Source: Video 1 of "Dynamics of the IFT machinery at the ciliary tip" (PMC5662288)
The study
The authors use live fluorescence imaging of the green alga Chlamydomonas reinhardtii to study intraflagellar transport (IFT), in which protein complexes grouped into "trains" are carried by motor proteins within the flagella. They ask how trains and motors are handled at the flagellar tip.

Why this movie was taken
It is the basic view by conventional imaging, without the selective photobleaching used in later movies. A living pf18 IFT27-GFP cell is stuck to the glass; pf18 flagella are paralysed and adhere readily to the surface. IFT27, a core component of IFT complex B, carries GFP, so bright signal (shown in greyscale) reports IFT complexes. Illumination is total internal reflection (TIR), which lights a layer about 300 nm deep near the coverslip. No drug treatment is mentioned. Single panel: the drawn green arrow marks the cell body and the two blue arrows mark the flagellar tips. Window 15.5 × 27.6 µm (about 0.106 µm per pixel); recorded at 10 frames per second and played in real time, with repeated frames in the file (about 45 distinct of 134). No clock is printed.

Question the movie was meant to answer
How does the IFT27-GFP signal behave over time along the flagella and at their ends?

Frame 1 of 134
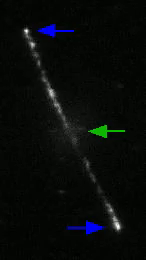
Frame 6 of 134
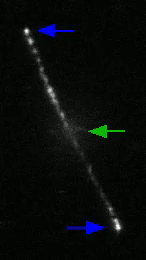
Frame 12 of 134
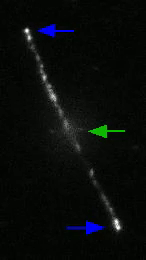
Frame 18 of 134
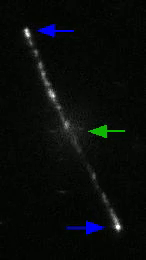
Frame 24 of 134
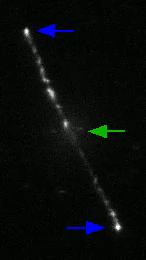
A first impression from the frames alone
An IFT27 patch stays at one place on the shaft while trains cross it. Seen: a bright patch is present from the first frame to the last. Two outgoing trains cross it and are clear of its tipward side by frame 114. The patch then stays a separate bright spot in frames 114-132, while the next bead on the base side has not yet reached it. A simple queue or a shaft segment lying closer to the glass would therefore not readily explain it, although unresolved faint trains could contribute. Established: in adhering pf18 cells, trains can pause when coupled through membrane glycoprotein to the glass. Inference: one or more paused trains, or IFT-B shed from trains, are held here without blocking traffic. The second flagellum has no equally lasting patch.

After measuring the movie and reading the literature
A parked IFT patch that traffic passes
In one of the two flagella of this alga, a spot of transport protein stays at the same place on the shaft throughout a 4.5-second movie while moving trains pass it, which fits, but does not prove, the parked trains already described in cells stuck to glass.

What is missing comes first. The movie has no membrane or axoneme marker, no bleaching of the patch and no calcium change, and it lasts 4.5 s without showing a train stop at or leave the patch. Cause and contents are therefore untested.

What is seen is firm for one flagellum. In 1 of the 2 flagella of 1 cell, an IFT27 patch sits 7.2 µm behind the tip and 3.5 µm from the basal spot in 45 of 45 distinct frames. Between trains the shaft drops to a median floor of 22, while the patch stays near 80, in a compact spot about 0.8 µm long that does not drift. The other flagellum has no such mid-shaft patch.

Trains pass it. Of four seeded tracks, three could be followed, and all three went on beyond the patch. Two kept their brightness over it; the third dimmed from 43 to 16 over it and was back at 42 beyond. Speeds there are too short to exclude slight slowing. If this segment simply lay closer to the glass, trains should brighten as the floor does. The floor is about four times higher, but the swing from trains is 42 at the patch against 45 and 56 beside it, with clipped frames removed. Unknown display contrast keeps this from being final.

Other movies of the strain give weaker support: a raised stripe in 2 of 3, absent in Video 2. In Video 3 passing signal is raised too, so height may explain it. In Video 4 a stripe that seemed to start mid-movie proved to be present earlier and only brightened, so I withdraw it as a stopping event.

The best reading is one or more parked trains with traffic passing, at about 65%. Shed or anchored IFT-B remains possible. The patch does not fade, but neither does the whole flagellum, so this does not show exchange. Tethering to glass is inferred from earlier work.

The source paper does not describe the patch and calls pauses of outgoing trains very rare. Figure 1a shows no static shaft stripe, nor do the bleached-flagellum examples show a lasting one, and the 11-cell average is flat. The same laboratory's 2013 paper, on this strain, already reports single and grouped paused trains, immotile cells with paused trains in both flagella, and calcium dependence. The phenomenon is known. What is left is a small measurement, three trains in one flagellum, of traffic passing a parked patch.

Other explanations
1. Shaft closer to the glass (TIR gain), about 12%. For: flagella vary in height; in Video 3 passing signal is raised with the floor (swing 39 against 26-27, floor 41 against 22-23); display contrast in Video 1 is unknown. Against, in Video 1: floor about 4 times higher but train swing not higher, also without clipped frames (42 against 45 and 56), and no train brightens clearly.
2. IFT-B shed or anchored on the shaft, exchanging with traffic, about 15%. For: no decline (interval -3.5 to +5.0 %/s) although 0.07 per s bleaching is quoted for TIR. Against: no lasting loss of brightness in 3 of 3 trackable trains; the whole flagellum does not fade either (+1.3 and -1.5 %/s), so the quoted rate probably does not apply and the lack of decline says little.
3. Debris or membrane swelling, about 6%. For: static specks in the field. Against: transverse width 0.52 µm against 0.46-0.47 on the shaft and alignment with it. Not excluded.
4. Queue or mixture of moving trains, about 2%. Against: floor never below 80, position fixed.

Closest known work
Nearest: PMC3679542 (Shih 2013), opened in passages. Same laboratory and pf18 IFT27-GFP strain: pauses at 0.125 per s per cell, single or multiple paused trains, accumulation in one flagellum, immotile cells, separate kymographs of paused and moving trains, loss of mid-shaft pauses without calcium, an outgoing train stalled 20 s under a bead. Left as new: only the brightness and speed of trains crossing a parked patch, in 3 tracks of 1 flagellum; its figures could not be viewed here, so even that may be visible in them.
PMC11770126 (opened in passages): VashL mutant, transient stops tied to crossing of opposite trains, wild type mostly uninterrupted. Differs: mutant, brief.
PMC5662288 (source, opened in passages): pauses very rare.
Collingridge 2013: cited by the source, not found, not opened.

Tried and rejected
A newly stopped train in Video 4, first taken as support, failed the check: the stripe at 1.65 µm already exceeded its flank by 37-45 in every earlier block and then by 67-77, so it brightened rather than appeared. It is withdrawn. The near-base stripe in Video 4 is saturated and close to where the flagellum leaves the lit layer. Video 3 is not a clean repeat, because passing signal rises there too; the tip recedes about 0.5 µm while the patch stays, but the tip dims and may be lifting, so it does not show anchoring to glass. No-bleaching as evidence for exchange: dropped, since the whole flagellum does not fade. Moving queue: rejected. Repeated frames, drift and clipping: not the cause.

